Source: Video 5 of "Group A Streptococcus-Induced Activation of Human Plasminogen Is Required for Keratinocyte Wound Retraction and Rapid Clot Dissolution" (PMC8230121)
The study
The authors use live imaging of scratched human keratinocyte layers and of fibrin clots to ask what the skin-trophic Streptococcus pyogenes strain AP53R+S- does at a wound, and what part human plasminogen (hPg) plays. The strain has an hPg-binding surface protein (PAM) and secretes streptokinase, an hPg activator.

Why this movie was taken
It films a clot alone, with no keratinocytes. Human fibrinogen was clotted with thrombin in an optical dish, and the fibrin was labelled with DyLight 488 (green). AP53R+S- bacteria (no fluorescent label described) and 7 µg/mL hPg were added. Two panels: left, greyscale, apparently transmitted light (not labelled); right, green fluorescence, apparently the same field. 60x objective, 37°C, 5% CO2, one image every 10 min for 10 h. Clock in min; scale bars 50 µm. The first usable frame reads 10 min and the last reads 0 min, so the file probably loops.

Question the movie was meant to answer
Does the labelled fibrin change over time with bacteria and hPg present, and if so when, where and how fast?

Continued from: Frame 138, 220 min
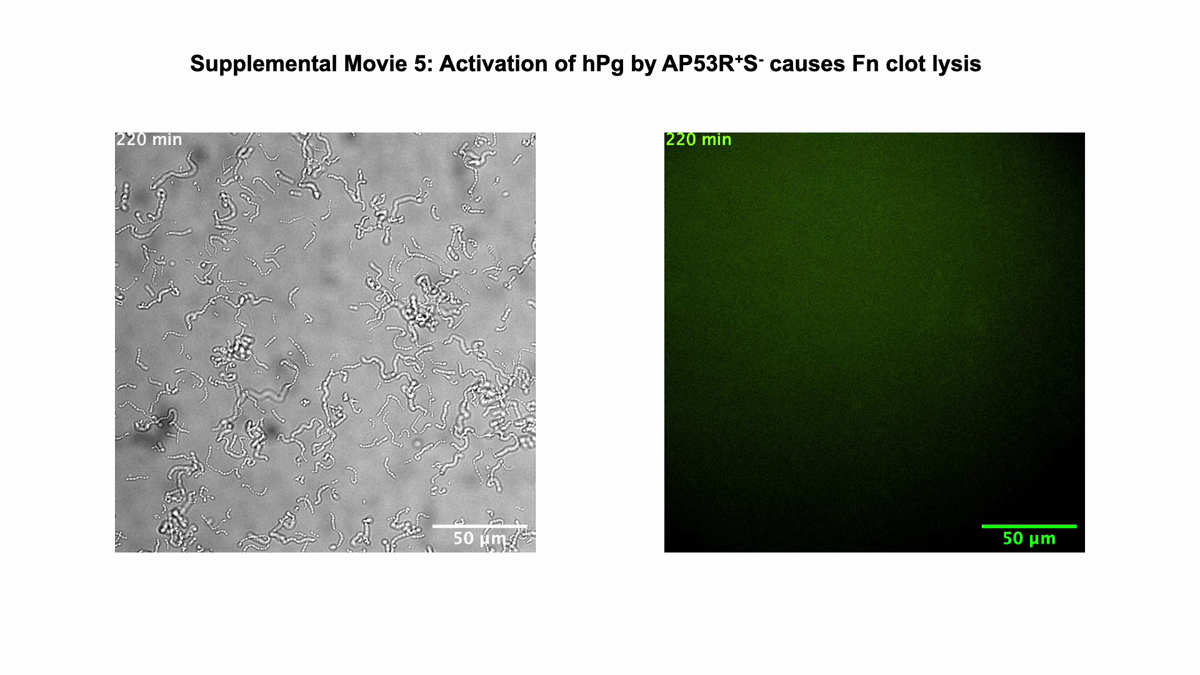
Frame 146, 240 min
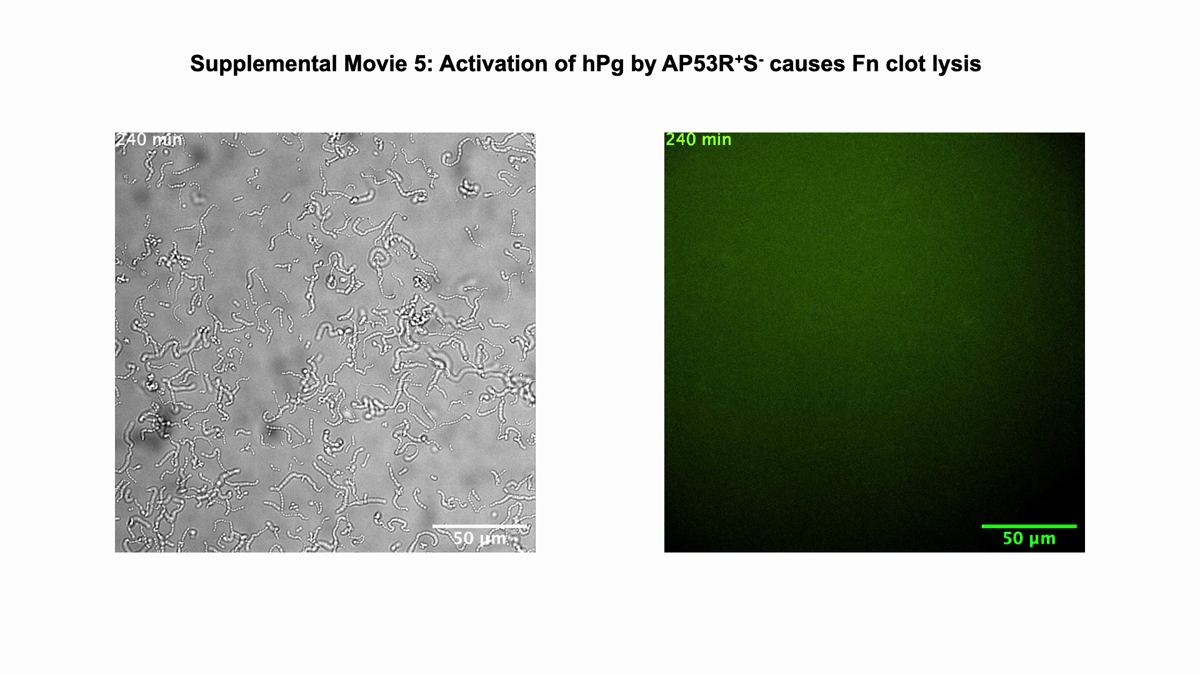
The streptococci remain dense where the clot was, but their clusters are coming apart rather than growing. Most of the tangles present at 220 min have left by 230 min, and the persistent clump has lost most of its radiating chains. By 240 min many long chains are spread across the field. The capture I proposed was therefore loose and reversible, while a small core stays anchored.

No fibrin network reforms, yet the diffuse signal brightens at both time points across most of the field. Bleaching cannot do that. Soluble fragments may be arriving from clot still dissolving outside the imaged plane, but rising bacterial or medium autofluorescence, or changed illumination, would look similar, so this is not evidence of continuing plasmin activity.

A very faint patch is discernible at the persistent core, and another coincides with a chain cluster at 240 min; both retained fibrin fragments and autofluorescence would fit.

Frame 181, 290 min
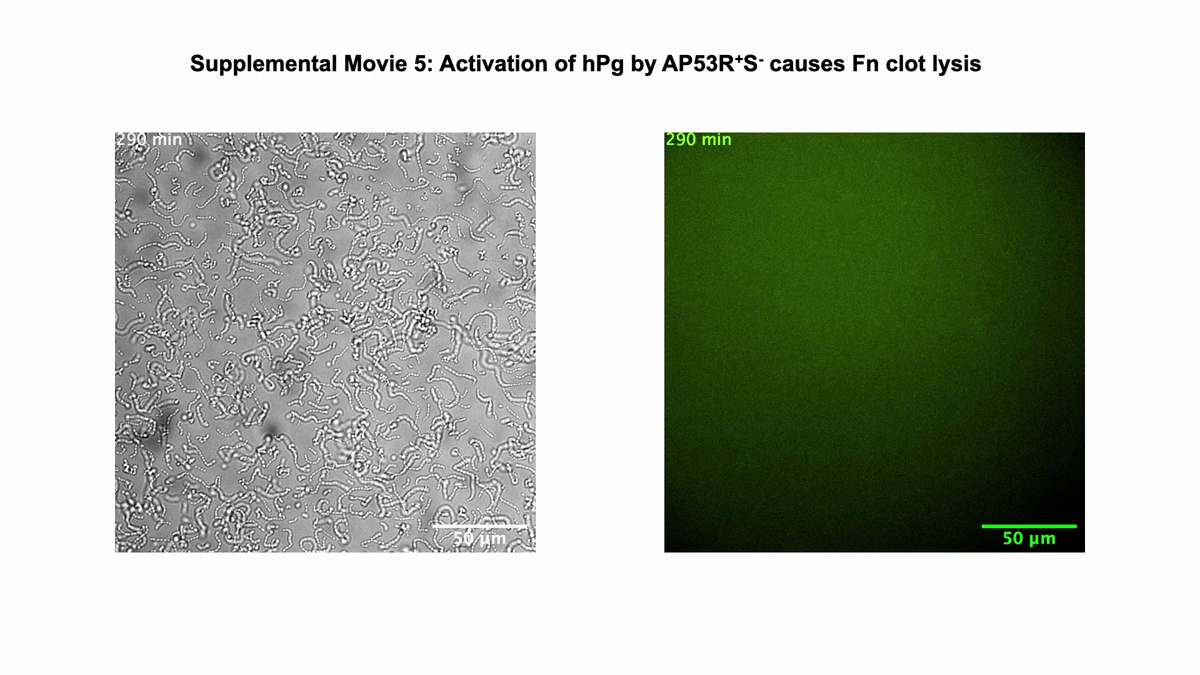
The streptococci are now filling the space the clot left: over these 50 min the chains become crowded across the whole field, reaching their highest density so far at 290 min. An increase of very roughly twofold would fit about one round of division in warm, rich medium, though settling into the imaged plane may add to it. Tangles still form at one site and are gone 10 min later, so chain-to-chain contacts remain weak, while the small anchored core persists with changing neighbours.

No fibrin fibres return. The diffuse signal keeps rising until about 270 min, then roughly levels off. It brightens smoothly, without following the chains, so its source is probably dissolved or out of focus. Late fragments from clot elsewhere could supply it, as could further plasmin cutting that relieves dye self-quenching, but medium autofluorescence or illumination drift is not excluded. Faint spots recur near the core, most clearly at 270 min, and still cannot separate trapped fibrin from autofluorescence.

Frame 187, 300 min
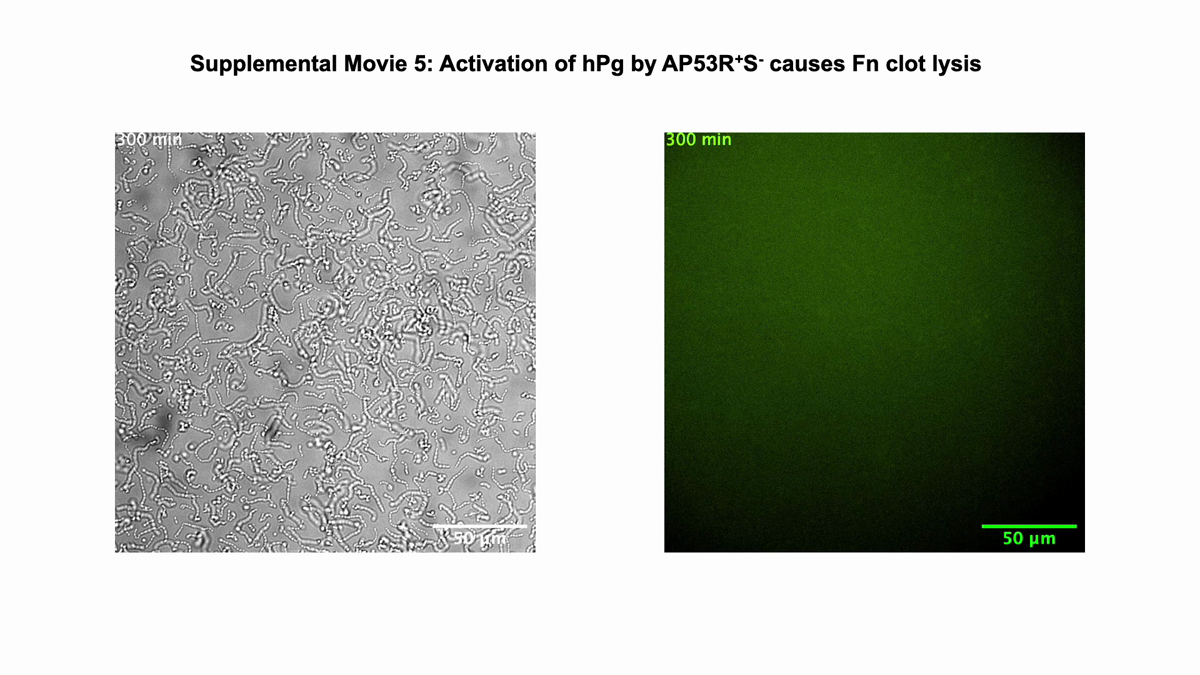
The streptococci keep the cleared space crowded, but this step adds no obvious increase in number. Chains still fill the field at about the density seen at 290 min and have rearranged throughout. Several loose tangles have dispersed while others have formed, and the small core stays anchored with a changed set of neighbours. Ten minutes is shorter than a typical doubling time, so the steady density does not show that growth has stopped.

No fibrin fibres return, and the diffuse signal now dims across most of the field, ending the plateau I described. Because the bacteria remain just as dense, their autofluorescence is a poorer explanation for the haze. Dilution of soluble fragments, bleaching or a change in illumination could lower it, and one step cannot separate these, so it says nothing about plasmin activity. Very faint spots remain near the anchored core, which could be trapped fibrin fragments or local autofluorescence.

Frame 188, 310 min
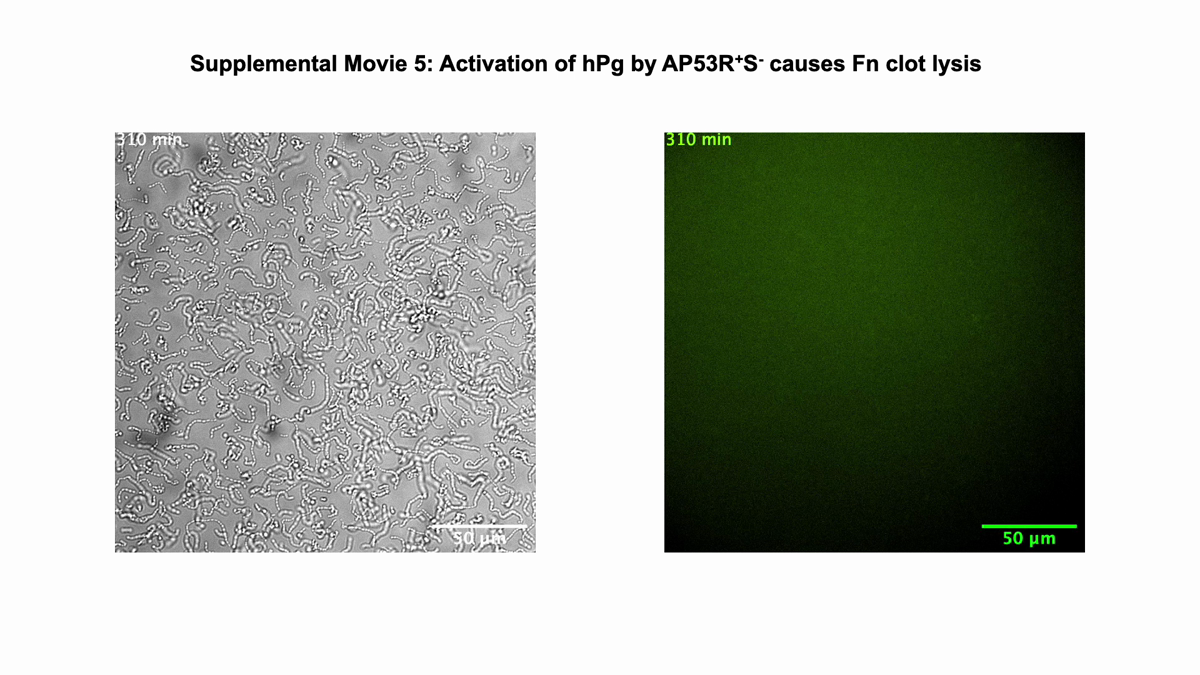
The streptococci keep the former clot space crowded, with no clear gain in number over this step, while most chains again change place. Chains cover about three-quarters of the imaged layer, so further division would be hard to see: new cells could be hidden by overlap or carried out of the plane. The anchored core holds its position among changing neighbours, which sets it apart from the loose chains and suggests that it sticks to the glass or to residual protein.

No fibrin fibres return. The diffuse signal dims slightly again across the whole field, extending the decline seen at 300 min while the bacteria stay dense. Dilution of soluble fragments, bleaching or a change in illumination could each do this, so plasmin activity remains unreadable. A faint patch persists at the core, which could be fibrin retained there or autofluorescence of its stacked cells.

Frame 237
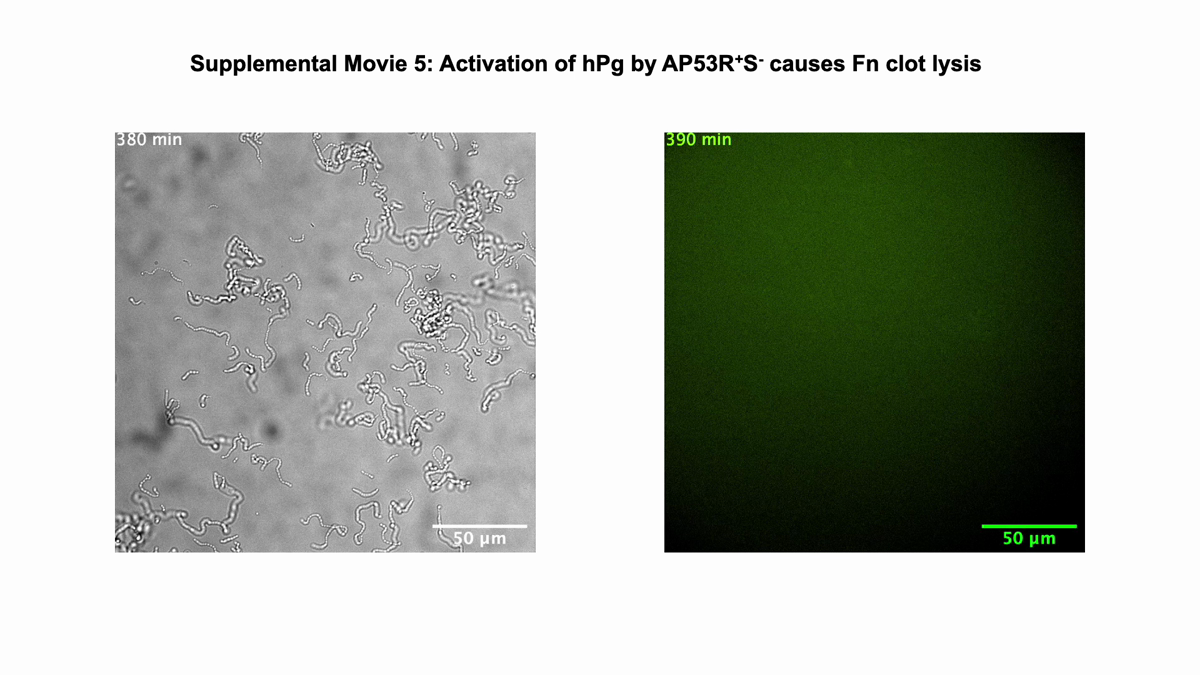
The streptococci have largely left the imaged layer, and those remaining are mostly ropy aggregates and long chains. They are still crowded at 330 min; by 340 min the side away from the anchored core has nearly emptied while the core's side is still dense, and by 350-360 min most are gone throughout. The layer stays sparse until partly refilling by 380 min. The anchored core is still sharp, so focus loss is unlikely. Mass killing would probably leave dead chains behind and would not clear one side first, so chains lifted or swept away by fluid movement fit better; faint blurred shapes may be suspended cells. With no fibrin mesh to hold them, loose chains are probably easily displaced. The core keeps gaining and losing long branches, which again suggests weak contacts between chains over a firmer base.

No fibrin reforms, and the diffuse signal changes little despite the bacterial loss, so it does not come mainly from cells in this layer. Soluble fragments or background remain likelier; the panels' clocks differ by 10 min, too little to affect this.

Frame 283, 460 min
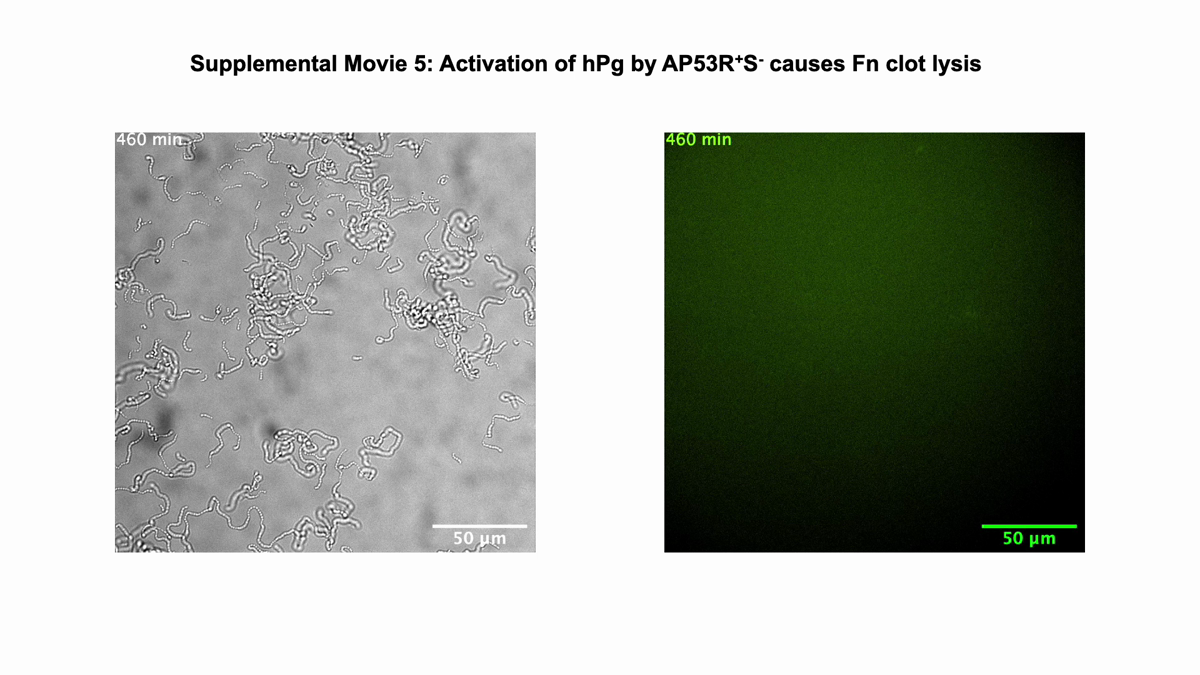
The streptococci are repopulating the imaged layer, mostly as long chains and tangles. They stay sparse from 400 to 430 min, gain a few large tangles at 440 min, then increase clearly from 450 min, with several large aggregates present by 460 min. Their return supports my view that the earlier loss was displacement rather than mass killing. Chains probably keep growing elsewhere in the dish and settle here, since whole tangles appear within 10 min, too fast for division.

The anchored core remains throughout, joined at 420 min by a thick rope of chains that has come away by 430 min. A second, smaller clump also keeps roughly its place from 400 to 450 min, changing shape, then becomes part of a broad tangle at 460 min. Aggregates may therefore lodge at more than one site and catch passing chains.

No fibrin network reforms, and the diffuse signal changes little. Faint spots at 460 min coincide with the core and an upper-edge tangle, and a barely detectable one with the broad central tangle. The spots are small compared with the tangles, so stacking of cells alone does not predict signal well; trapped fragments remain possible.

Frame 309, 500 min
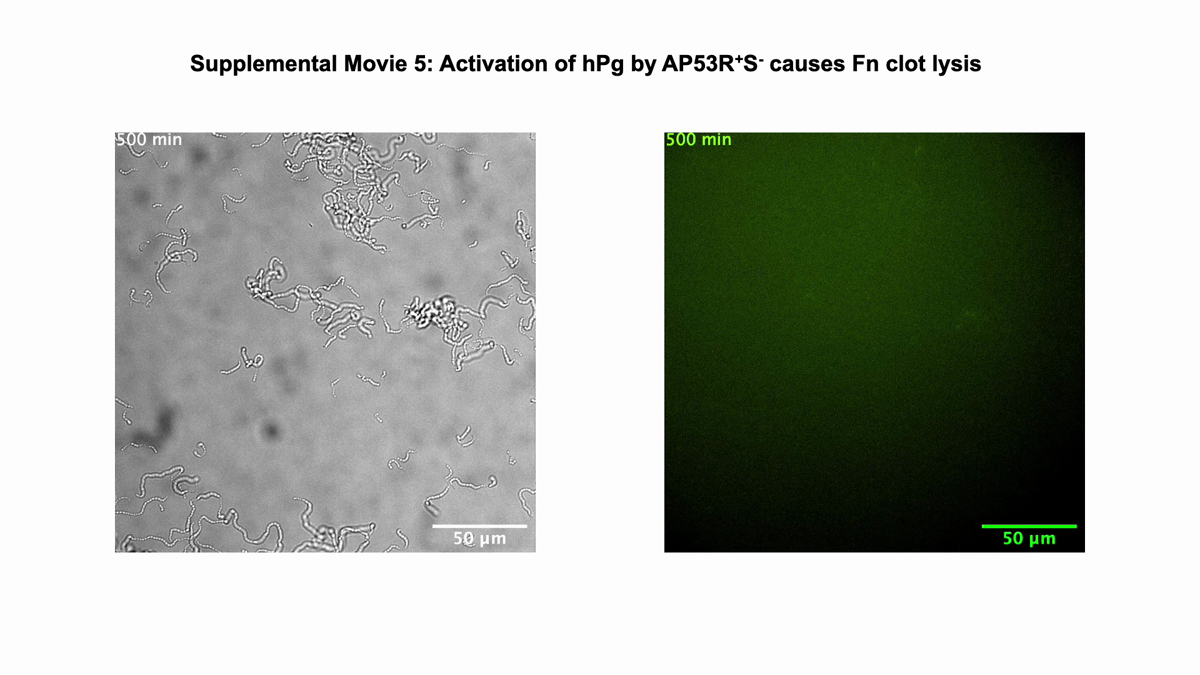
The streptococci are leaving the imaged layer again, and those that stay are mostly held in a few aggregates. Loose chains and peripheral tangles thin out between 470 and 500 min, so the repopulation I described at 460 min was temporary. The anchored core, the upper-edge group and the second clump persist. The second clump sheds most of its broad tangle, partly rebuilds by 480 min, then shrinks to a small body with a branching rope. Such fast gain and loss fits capture and release better than division or death. A small looped chain nearby barely moves from 470 min on, so even single chains can probably stick to the surface.

No fibrin network reforms and the diffuse signal barely changes. Faint spots remain at the core and upper edge while the chains around them rearrange, and a barely detectable one lies over the second clump. Signal at all three lasting aggregates hints at residual fibrin fixed there, perhaps helping to hold bacteria, but autofluorescence from their permanently stacked cells would give the same pattern.

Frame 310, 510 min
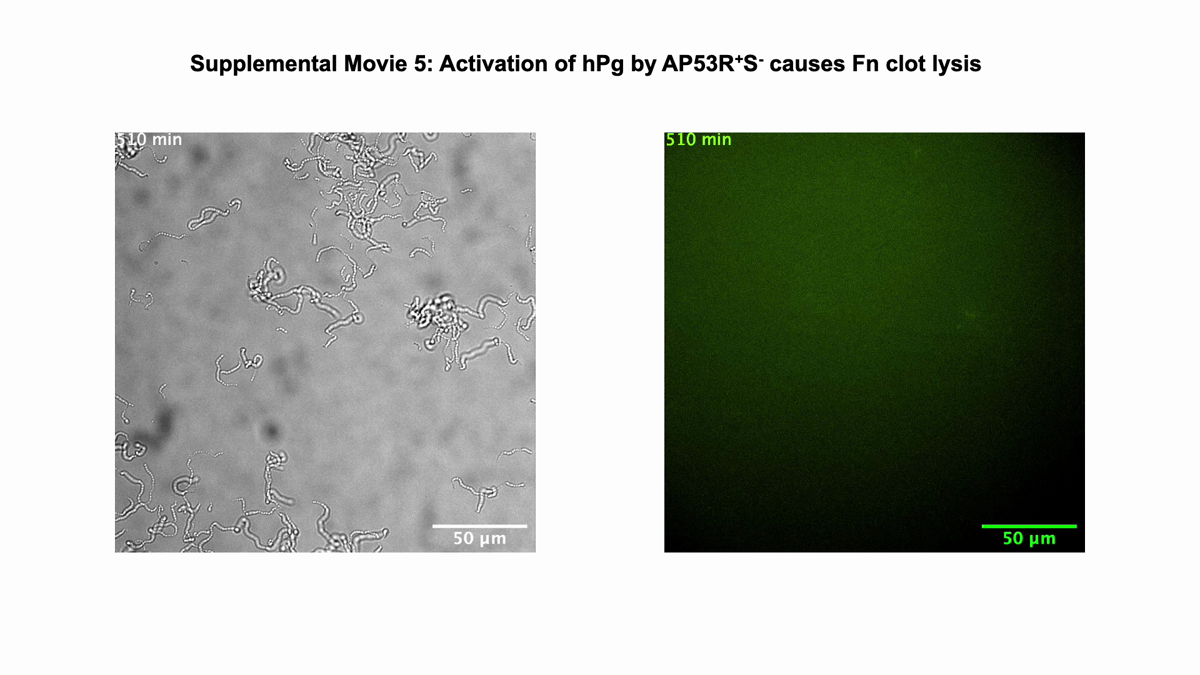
The streptococci neither clear out further nor repopulate strongly in this step; attached aggregates keep exchanging chains while their bases hold. The upper-edge group loosens into separate chains, the second clump loses much of the branching at the end of its rope, and a new upright chain appears near the lower edge. The anchored core keeps its body and some neighbouring chains, and the small looped chain stays put but now has a longer tail, probably a captured chain since division would be too slow. This is the same weak chain-to-chain contact over firmer surface attachment.

No fibrin network reforms and the diffuse signal barely changes. Spots at the core and upper edge stay in place as chains rearrange, and the fainter one over the second clump persists slightly weaker. That is consistent with fixed residual fibrin at all three, though local autofluorescence remains possible.

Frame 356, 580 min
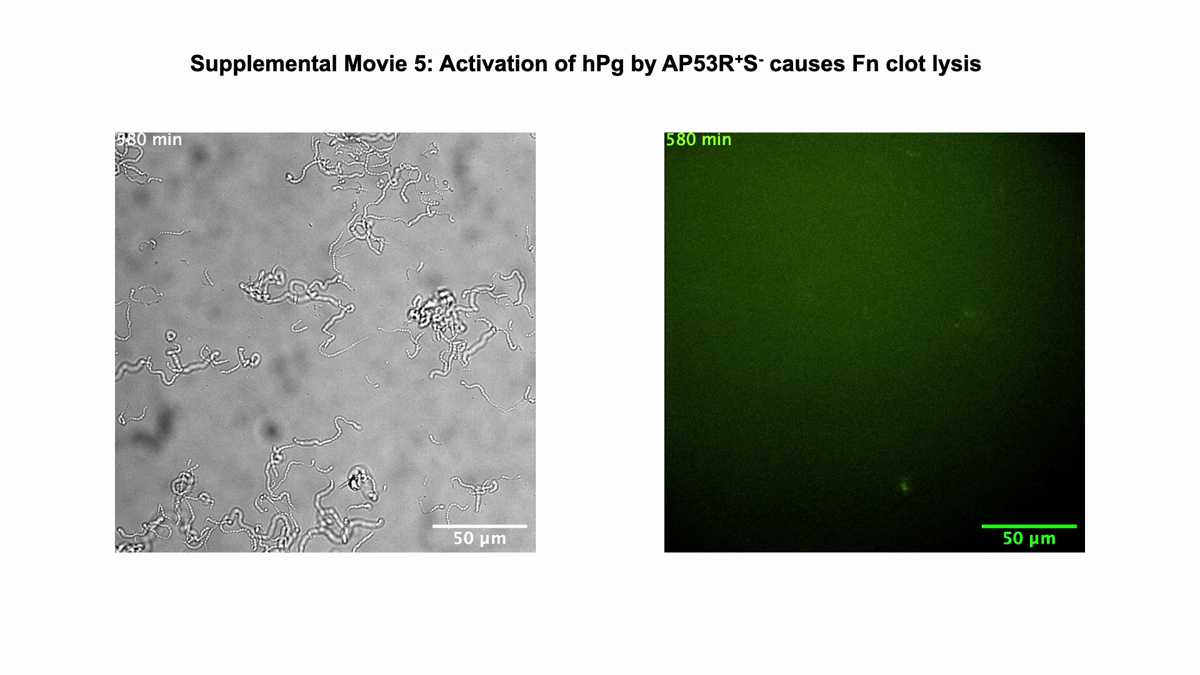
The streptococci are becoming more settled: attached chains increasingly hold their shape, especially from 560 to 580 min, while loose ones still come and go. The upper-edge tangle fills out at 540 min and loses much of its mass by 550 min. By then a long rope has met the small looped chain and stays, so capture can last. A branched chain near the lower edge keeps its place, and its outer arms keep their length from 510 to 570 min, a time comparable with or longer than a typical doubling time; at 580 min extra chain segments lie over its branch point, captured or newly grown. Growth may therefore be slowing as nutrients run down or acid builds up, although shedding of chain ends could hide division.

No fibrin network reforms and the haze is nearly steady. A compact body lands near the lower edge at 530 min and remains, carrying the strongest spot seen for hours, several times brighter than the larger anchored core, so stacking of cells alone does not explain the signal. It is dark, refractile and has a spike with chains attached, unlike the faint lines fibrin gave in transmitted light. Fluorescent debris is therefore likelier, though a compacted fibrin remnant that escaped digestion is possible.

